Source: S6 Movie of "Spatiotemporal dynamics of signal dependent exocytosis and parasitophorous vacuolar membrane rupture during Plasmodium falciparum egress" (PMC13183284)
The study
The authors tag proteins of the malaria parasite P. falciparum with fluorescent reporters and film live infected human red blood cells, to study secretion from vesicles called exonemes, the membrane of the vacuole that encloses the parasites (PVM), and the exit (egress) of daughter parasites (merozoites).

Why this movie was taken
To follow late-stage parasites (schizonts) for hours with no egress inhibitor present during filming. Tightly synchronized PfEXP2-mRuby3/PMX-SEP schizonts were taken at about 44 h post-invasion. SEP, fused to the exoneme protease plasmepsin X (PMX), is dark in acidic compartments and fluoresces at neutral pH (gray). EXP2-mRuby3 marks the PVM (magenta). Confocal, 37 °C, one image every 5 min for 5 h; printed clock 00h00m to 04h59m. Three rows, a small crop on top and two larger fields below, apparently separate examples. Columns: transmitted light (left), PMX-SEP (middle), EXP2-mRuby3, seemingly merged with PMX-SEP (right). Scale bars 5 µm.

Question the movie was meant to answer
Does PMX-SEP signal appear in these schizonts, when and where, and how does its timing relate to any change in the PVM or any exit of merozoites?

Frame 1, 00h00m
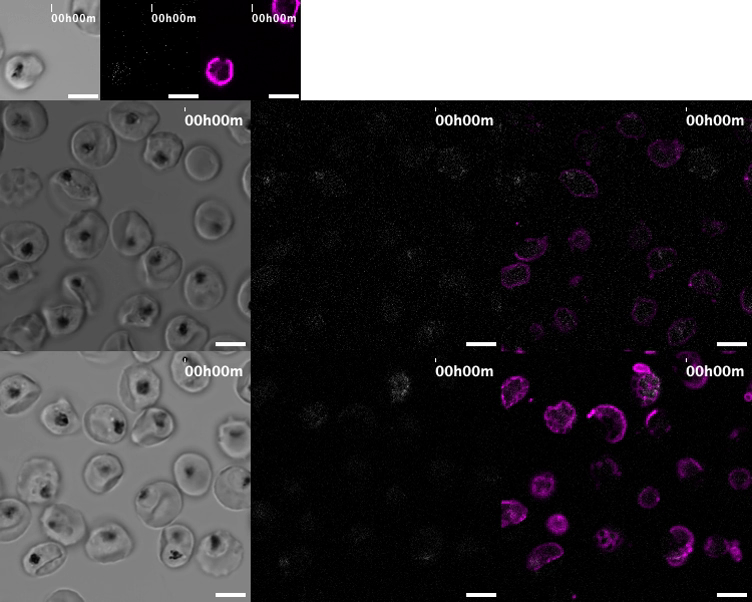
Each infected red cell holds a late-stage parasite enclosed by the PVM, a second membrane inside the host cell's own, where a single schizont divides into many merozoites. In other work, rising cGMP activates the kinase PKG, and calcium helps trigger the exonemes to discharge the proteases PMX and SUB1 into the vacuole. SUB1, matured by PMX, then processes vacuole and merozoite-surface proteins, the PVM breaks and the red cell membrane opens. PMX-SEP should stay dark in acidic exonemes and light up on release into the near-neutral vacuole, although neutralisation before fusion could also unmask it. EXP2 shows whether the PVM is still in place, so the movie can order secretion, PVM change and exit.

Most parasites now appear to be before discharge. Compact haemozoin, the waste of haemoglobin digestion, marks them inside unruptured red cells, and EXP2 outlines many with rims or crescents, consistent with largely intact vacuoles. PMX-SEP is near background, and a similar faint haze lies over a pigment-free red cell, so weak signal alone is not secretion. One schizont in the lower field is clearly brighter and grainy; it may already be starting discharge, or its exonemes may be incompletely quenched. Five-minute sampling will limit how finely these steps can be ordered.

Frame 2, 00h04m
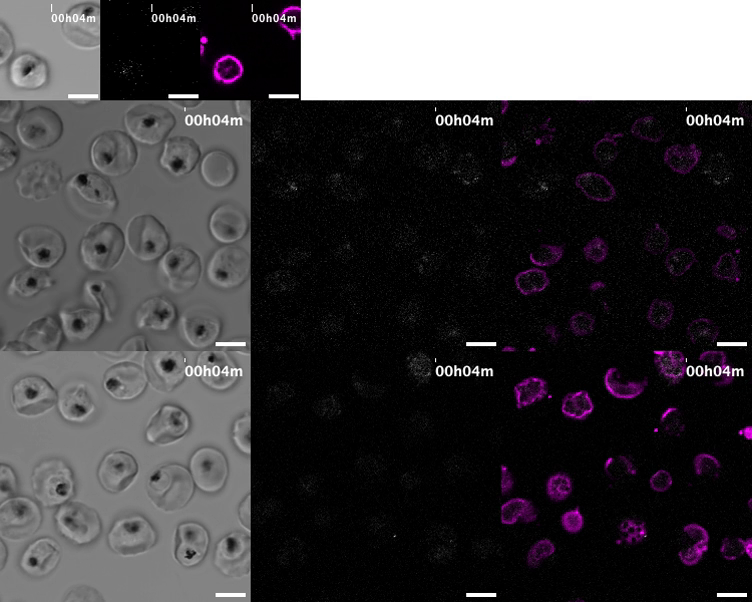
No schizont visibly crosses into egress in this interval. Haemozoin stays compact inside unruptured red cells, and no merozoites have escaped. The cells have drifted and some have turned, so changes in their EXP2 outlines need care. In the small crop, a PVM outline that looked open at one edge is now a closed ring. That break was therefore probably a matter of tilt, folding or focus rather than rupture, and the crescents elsewhere should be judged the same way until a loss persists.

The brighter, grainy schizont keeps its diffuse PMX-SEP signal without a clear rise, which favours a stable state or incomplete quenching over a discharge burst. Faint haze also persists over the pigment-free red cell, consistent with autofluorescence. In the lower field, one schizont's EXP2 surrounds several round dark spaces, perhaps PVM folded between forming merozoites. A tiny PMX-SEP spot now appears at its edge, but one point in one frame does not establish secretion.

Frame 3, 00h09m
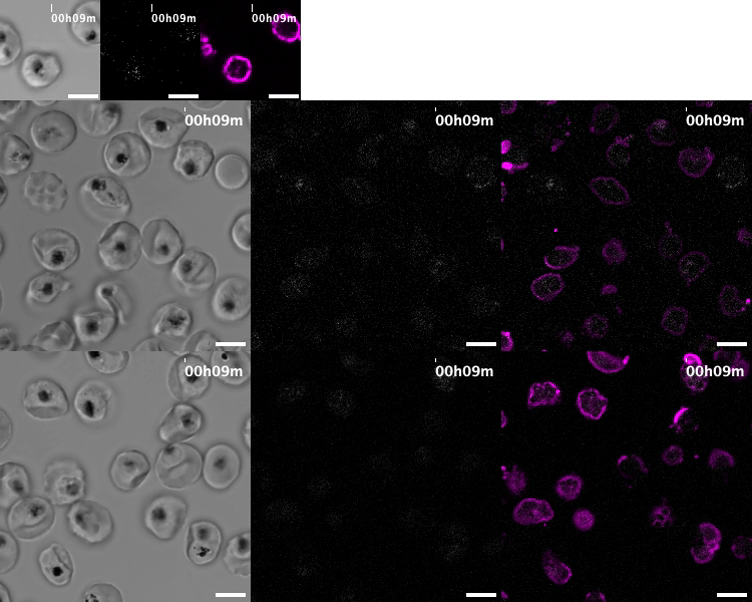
The schizonts remain in their pre-egress state. No red cell has opened, no merozoites have scattered, and no parasite shows a sustained rise in PMX-SEP. Several vacuoles that looked like crescents or kidney shapes now present fuller, more continuous EXP2 outlines as their host cells drift and turn, supporting intact PVMs seen at changing angles. The small-crop parasite keeps its closed ring.

The PMX-SEP point beside the schizont with the EXP2 meshwork is gone, so it was probably noise or passing debris rather than the start of exoneme discharge. That meshwork now shows fewer round spaces and looks fainter, which a shift in focal plane could explain without PVM breakdown. The grainy schizont, now partly under the clock, looks dimmer in PMX-SEP, not brighter. This argues further against a building discharge, although focus or bleaching could contribute. PMX is probably still mostly held in acidic exonemes, where SEP is quenched, but darkness alone cannot distinguish that from low expression.

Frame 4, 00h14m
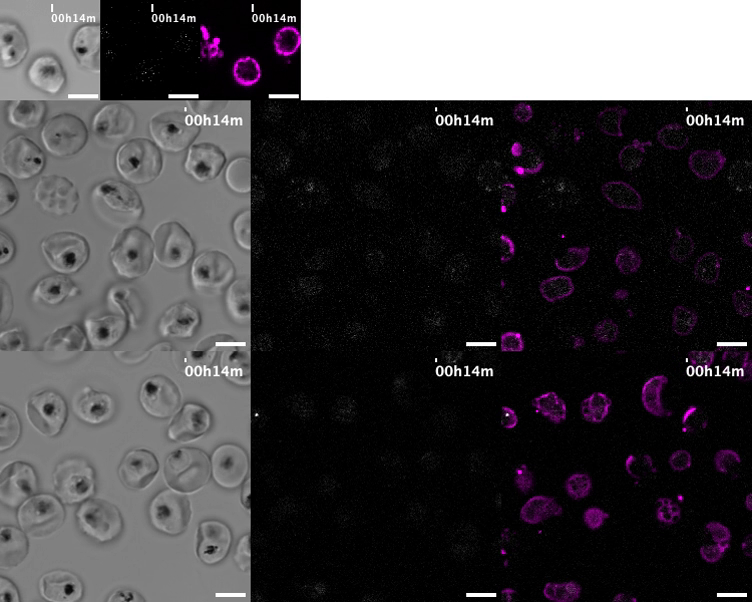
The schizonts still show no egress. Red cells remain closed around compact haemozoin, no merozoites are free, and no cell's PMX-SEP rises across its vacuole as a general exoneme discharge should make it.

The EXP2 meshwork that had faded is back, again surrounding several round dark spaces. This supports a focal-plane change over PVM breakdown. The spaces could be merozoites wrapped by PVM folds, but the size and number seen in one optical section cannot prove that segmentation is finished. Two neighbouring schizonts also show more internal EXP2 and wavier outlines, which could be PVM folding inward around daughter cells or a shifted section through an already lobed vacuole.

A sharp PMX-SEP point now sits within the EXP2 crescent of a parasite entering the lower field at its edge. It could be a local patch of neutral-pH PMX, but the earlier isolated point vanished within one frame, so this one needs to persist or spread before it counts as secretion.

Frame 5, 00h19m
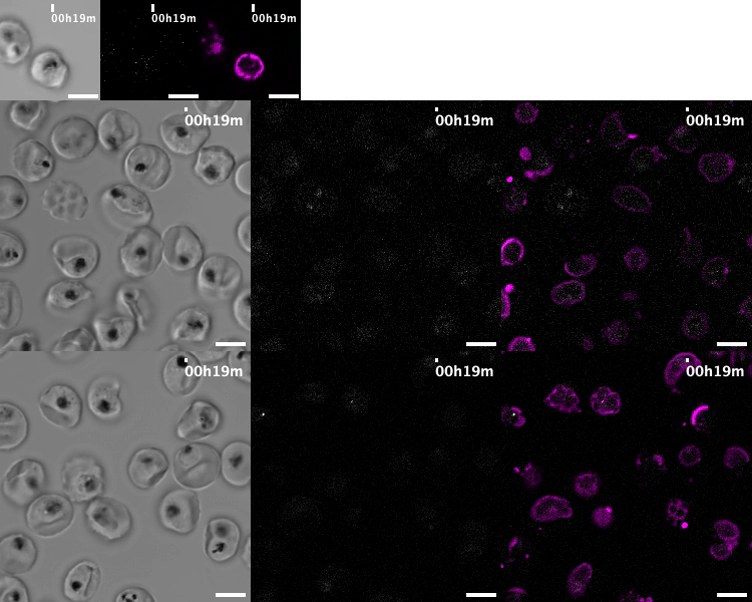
The schizonts remain before egress: red cells stay closed around compact haemozoin, no merozoites are free, and PMX-SEP does not fill any vacuole. The sharp PMX-SEP point in the parasite at the lower field's edge has persisted and moved with its EXP2 crescent, so camera noise is unlikely. It has not spread, so it could be a small neutral-pH pocket of PMX or a stable autofluorescent body, but not a general exoneme discharge.

Of the two neighbouring schizonts, one now shows EXP2 partitioning its interior into rounded spaces, while the established meshwork persists in another. This strengthens the idea of PVM folded between forming merozoites, though the section may have shifted. A faint PMX-SEP speck inside the newly partitioned schizont needs to persist.

In the upper field, the brightest grainy signal comes from a knobbly cell with no visible haemozoin or EXP2 rim, probably a crenated, uninfected red cell that is autofluorescent.

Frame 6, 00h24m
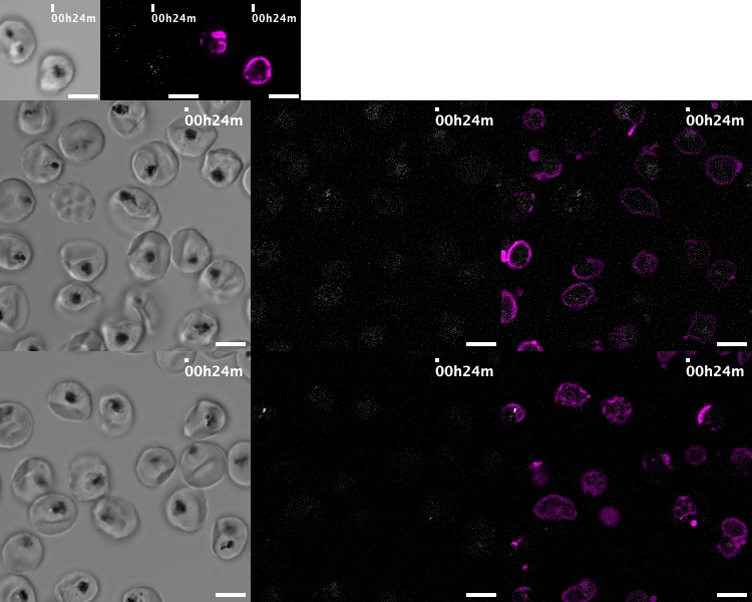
The schizonts are still holding before egress. Red cells stay closed around compact haemozoin, no merozoites are free, and no vacuole fills with PMX-SEP, so there is still no sign of a general exoneme discharge.

The PMX-SEP point in the parasite at the lower field's edge persists for a third frame and now looks elongated or double. It remains confined beside the EXP2 rim, whereas PMX released into the vacuole should spread around the merozoites. A small neutral-pH pocket or an autofluorescent body remains possible. The speck inside the newly partitioned schizont is gone, so it does not support secretion, and a new faint speck at the edge of the meshwork schizont needs the same test.

EXP2 still forms an internal network in both schizonts, and a third, rounder one now shows more internal texture. This fits PVM folding between daughter cells, although a shifted optical section could also produce it. The small-crop parasite keeps its closed PVM ring.

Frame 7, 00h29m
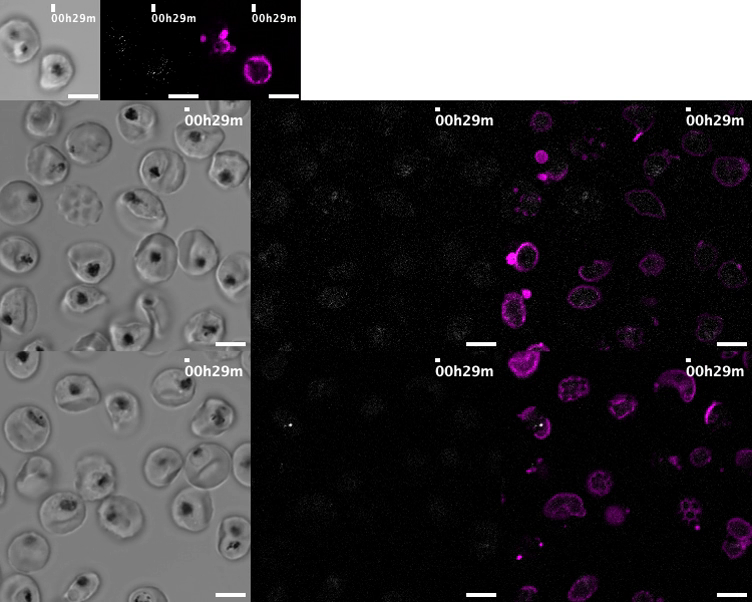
The schizonts remain before egress: red cells are closed around compact haemozoin, no merozoites are free, and PMX-SEP fills no vacuole. The clearest change is in the meshwork schizont, where EXP2 now forms a honeycomb of small rings, each roughly 1 µm across. That is close to merozoite size and strengthens the case for PVM folded around individual daughter cells, although a better-placed optical section could have revealed a network already there. Its PMX-SEP speck has gone, so this pattern appears without detectable discharge.

The PMX-SEP point near the lower field's edge persists for a fourth frame, compact again with a fainter companion. A stable pocket or autofluorescent body now looks more likely than the start of discharge.

In the upper field, two vacuoles at the edge show bright, rounded EXP2 bodies against otherwise continuous rims. These are probably PVM extensions or folds in the host cell, not rupture. The small-crop ring stays closed, while its neighbour's EXP2 changes from lobes to a small ring with knobs, probably from turning.

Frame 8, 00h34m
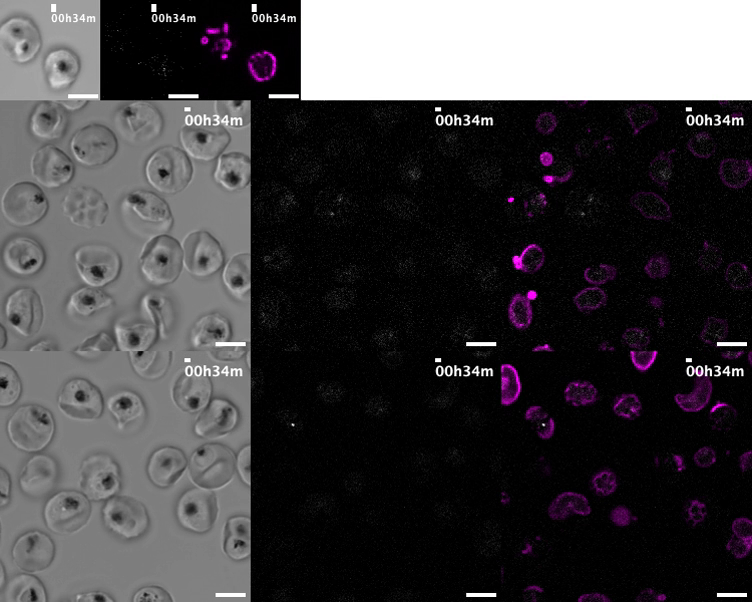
The schizonts still hold before egress: red cells stay closed around compact haemozoin, no merozoites are free, and no vacuole fills with PMX-SEP. In the honeycomb schizont, EXP2 has gone from several clear small rings to one scalloped ring with faint internal structure. With the host cell closed and no PMX-SEP rise, this is probably a shifted optical section through a folded PVM rather than breakdown. The honeycomb therefore cannot be used to time segmentation.

The small-crop parasite keeps its ring, but the rim is now more scalloped and beaded. The PVM may be starting to follow the contours of forming merozoites, though turning could do the same, so the change needs to persist. Its neighbour's EXP2 appears as separate rods and rings, probably sections through PVM extensions or vesicles in the host cell.

The PMX-SEP point near the lower field's edge persists for a fifth frame without spreading, and its fainter companion is gone. That again favours a stable pocket or autofluorescent body over spreading discharge.

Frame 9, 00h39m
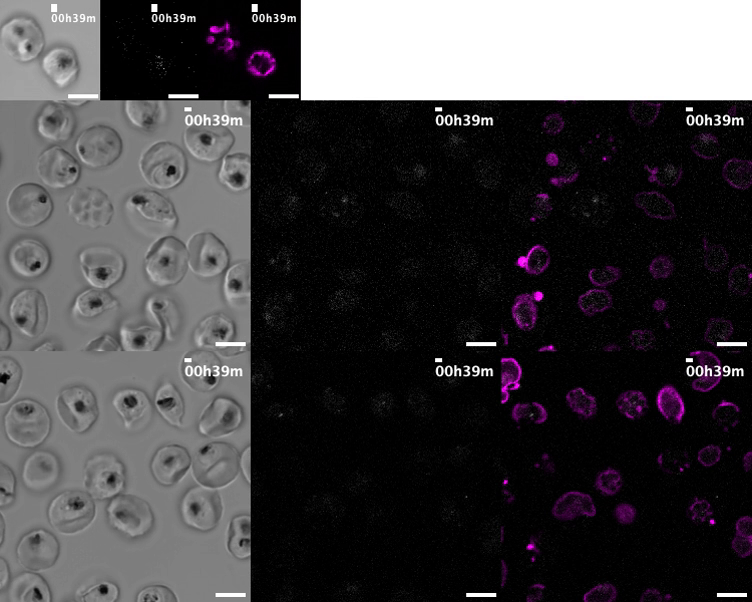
The schizonts still hold before egress: red cells stay closed around compact haemozoin, no merozoites are free, and no vacuole fills with PMX-SEP. In the small crop, the PVM keeps its scalloped, beaded outline for a second frame and now looks rounder. This modestly strengthens the idea that the membrane is following the contours of forming merozoites. Faint grainy PMX-SEP over that parasite was already there five minutes ago and is not clearly rising, so it does not yet indicate discharge.

The PMX-SEP point near the lower field's edge has dimmed to a short smear as its parasite turned. No signal spreads through the vacuole, so it probably moved partly out of focus; loss of a small neutral-pH pocket is also possible.

The former honeycomb schizont now shows scattered EXP2 foci inside its rim, probably another section through a folded PVM. Elsewhere, an upper-field vacuole shows a knobbed EXP2 extension, while a vacuole at the lower field's edge shows looped EXP2. With both host cells still closed, these are more likely PVM extensions or folds than rupture.

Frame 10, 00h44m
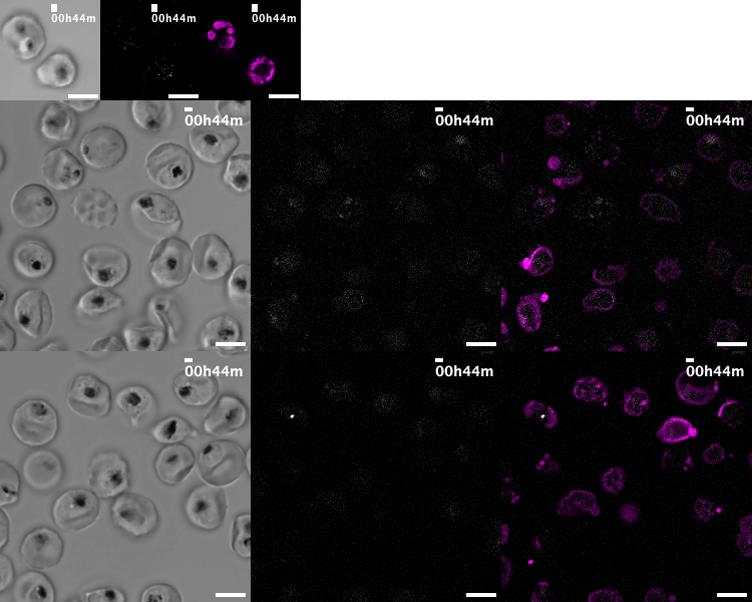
The schizonts still hold before egress: red cells remain closed around compact haemozoin, no merozoites are free, and no vacuole shows a clear, general PMX-SEP rise. The PMX-SEP point near the lower field's edge is bright and compact again, so its dimming five minutes ago was probably a focus effect, not loss of a neutral-pH pocket. It lies between two EXP2 lobes, close to the haemozoin, so pigment-associated autofluorescence is another candidate; its failure to spread still argues against discharge.

In the upper field, one schizont shows a faint, grainy PMX-SEP outline just inside its EXP2 rim. PMX reaching the vacuole could look like this, but the signal is near background and must persist or strengthen.

EXP2 again partitions the interior of one of the neighbouring schizonts, and the small-crop PVM stays scalloped for a third frame, both consistent with membrane following forming merozoites. The brightest vacuole has turned and shows an EXP2 bead at one tip, probably a PVM extension.

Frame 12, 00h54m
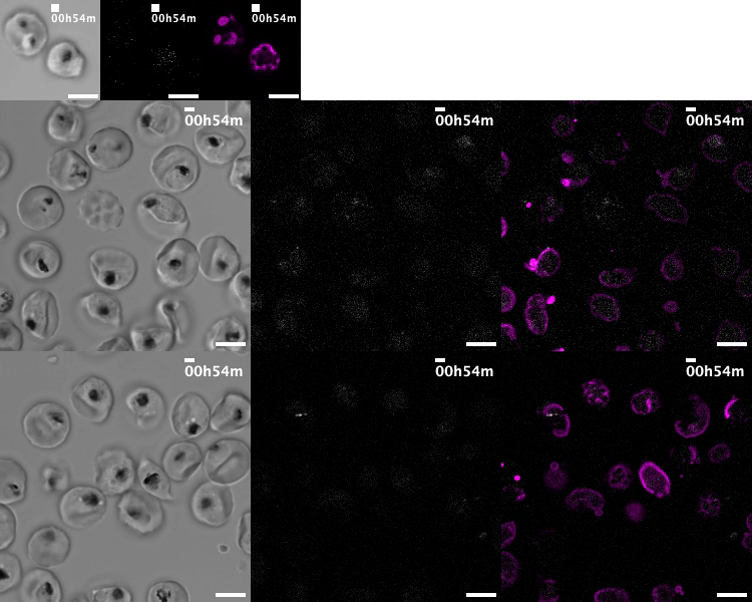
One red cell in the lower field has probably lysed, but not through recognisable egress. The smooth, pigment-free cell disappears within the first five minutes, leaving a shrunken body about 4 µm wide where EXP2 is now a diffuse disc with a small ring at its edge. Scattered EXP2 spots there beforehand suggest it may have held a vacuole out of focus, so it was not a secure uninfected control. No PMX-SEP rise or ordered burst of merozoites appears. Premature host lysis fits, though the cell may have detached and been replaced by debris. A few small bodies in the medium now cannot be identified as merozoites.

The other schizonts still hold. In the upper-field schizont with the faint PMX-SEP outline, the outline is now a grainy disc, but its total signal has not fallen and its EXP2 rim is still there, so a slow start to PMX exposure remains open. The persistent PMX-SEP point is now a short row beside the EXP2 rim, probably from movement during scanning. In the small crop, the PVM keeps its lobed ring, supporting a contour that follows forming merozoites, while its grainy PMX-SEP remains near background.

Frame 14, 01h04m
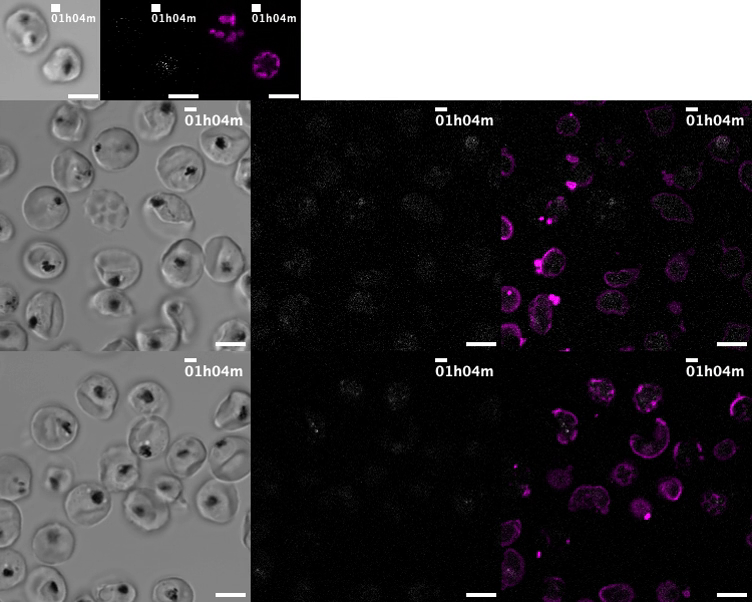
The schizonts still hold before recognisable egress, with no merozoite burst, but some may be starting to show faint PMX-SEP. In the two neighbouring schizonts with internal EXP2, the near-background haze becomes slightly grainier, more clearly in one, while their host cells stay closed. The small-crop parasite's PMX-SEP also looks a little more distinctly punctate. Early unmasking of PMX is possible, but focus and noise could explain so small a gain. If real, it precedes visible PVM loss. The small-crop EXP2 ring rounds up and shows inward spokes, which fits membrane between forming merozoites.

The vacuole with the brightest EXP2 goes from a long oval to a dimmer ring about 4 µm wide, and its angular host becomes small and rounded with a thin tail. Turning on end, or host-cell distortion, is likelier than egress: the ring is closed and PMX-SEP does not rise.

The shrunken body left after probable lysis keeps its diffuse EXP2, again without dispersing merozoites. The persistent PMX-SEP point has separated into spots between two EXP2 lobes, still confined.

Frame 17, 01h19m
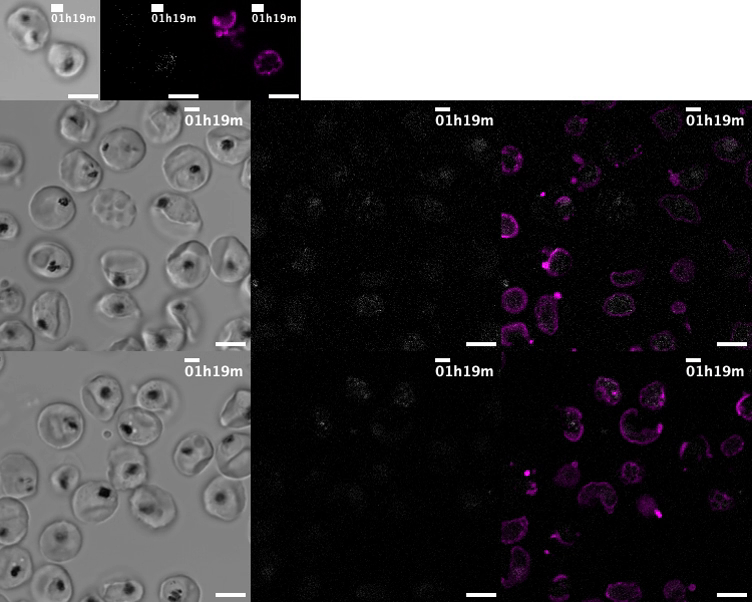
The schizonts still hold before egress: their host cells stay closed around compact haemozoin and no merozoites burst out. The vacuole with the brightest EXP2 settles an earlier question. Its ring widened as its host cell turned, then what is almost certainly the same cell reappeared nearby as a long oval with a bead at one tip, and finally left the field. The small rounded host and closed ring were therefore an end-on view, and its disappearance is drift rather than rupture.

The faint, grainy PMX-SEP in the two neighbouring schizonts and the small-crop parasite persists without a clear further rise. One upper-field schizont also looks slightly grainier inside a continuous EXP2 rim. A little PMX may be at neutral pH while the PVM is intact, but the signal remains near background and shows no discharge burst.

The small-crop ring loses its distinct spokes but stays closed, probably through turning. The persistent PMX-SEP spots brighten and dim without spreading, again suggesting focus or a confined body.

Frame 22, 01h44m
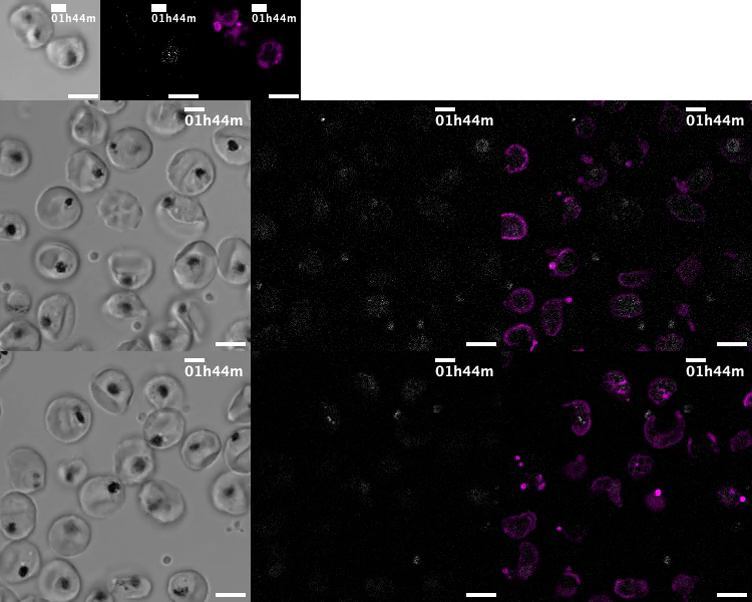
The schizonts in view still hold, but egress has probably begun elsewhere in the dish. From about 01h24m, small bodies 1–1.5 µm across gather between the cells in both fields, several carrying grainy PMX-SEP without EXP2. Their size and lack of PVM fit free merozoites that drifted in, still holding PMX at neutral pH on or around them. No schizont here empties to supply them, so their origin is unseen, and autofluorescent debris remains possible. Red cells around compact haemozoin stay closed.

In one upper-field schizont near the edge, a PMX-SEP disc or ring sits tightly around the haemozoin and moves with it, with no steady rise. Signal tied to pigment points to haemozoin-associated autofluorescence or material around the digestive vacuole, rather than PMX released around the merozoites. The upper-field schizont with a grainy interior is a better candidate: its PMX-SEP spreads across the parasite and slowly strengthens inside a continuous EXP2 rim. The neighbouring pair and the small-crop parasite stay faintly grainy without a clear rise. The confined PMX-SEP spots are bright again but still do not spread.

The large EXP2 crescent flattens to a bar and then reopens, so its vacuole was turning. The honeycomb schizont shows its compartments again, supporting a stable folded PVM.

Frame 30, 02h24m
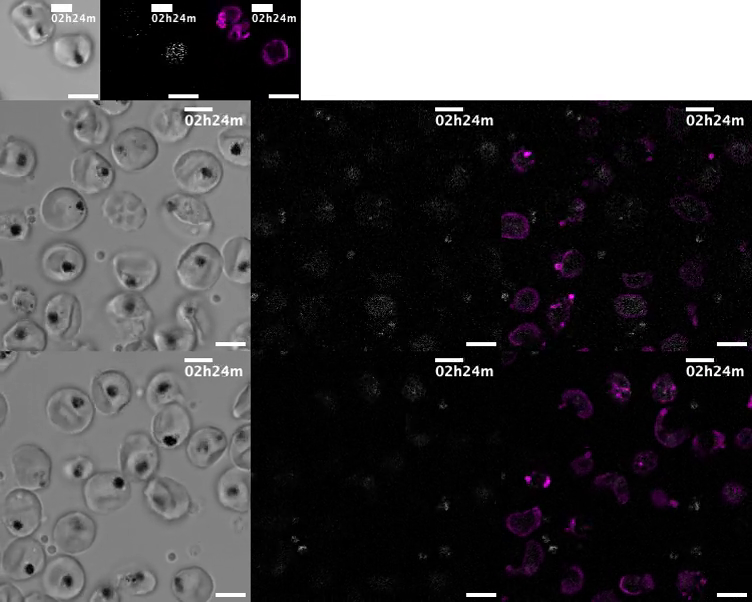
The small-crop schizont now gives the best candidate for exoneme discharge so far. Its PMX-SEP rises about two- to threefold over 40 minutes, from scattered faint grains to a disc of distinct puncta, while EXP2 keeps a closed ring and the red cell stays shut around its haemozoin. PMX is probably reaching neutral pH before the PVM breaks, either by release into the spaces around merozoites or by neutralisation of exonemes before fusion; puncta cannot separate these. The ring also becomes smoother and less scalloped. In other work the vacuole rounds up without swelling, in a calcium-dependent step before rupture (PMC11731718), and this may be that step, though turning could contribute.

The upper-field schizont with a grainy interior strengthens and then levels off inside its EXP2 rim; the neighbouring pair changes little. The haemozoin-bound signal in the schizont near the edge fades while its host stays closed, so it does not mark discharge. The confined spot in the lower-field crescent is lost from view without spreading. Turning is one explanation; another is that a small PMX compartment became acidic, since compact spots in younger schizonts also dim.

More PMX-SEP-positive, EXP2-negative bodies gather in small clumps between or against red cells, consistent with merozoites from unseen egress; no schizont here visibly empties.

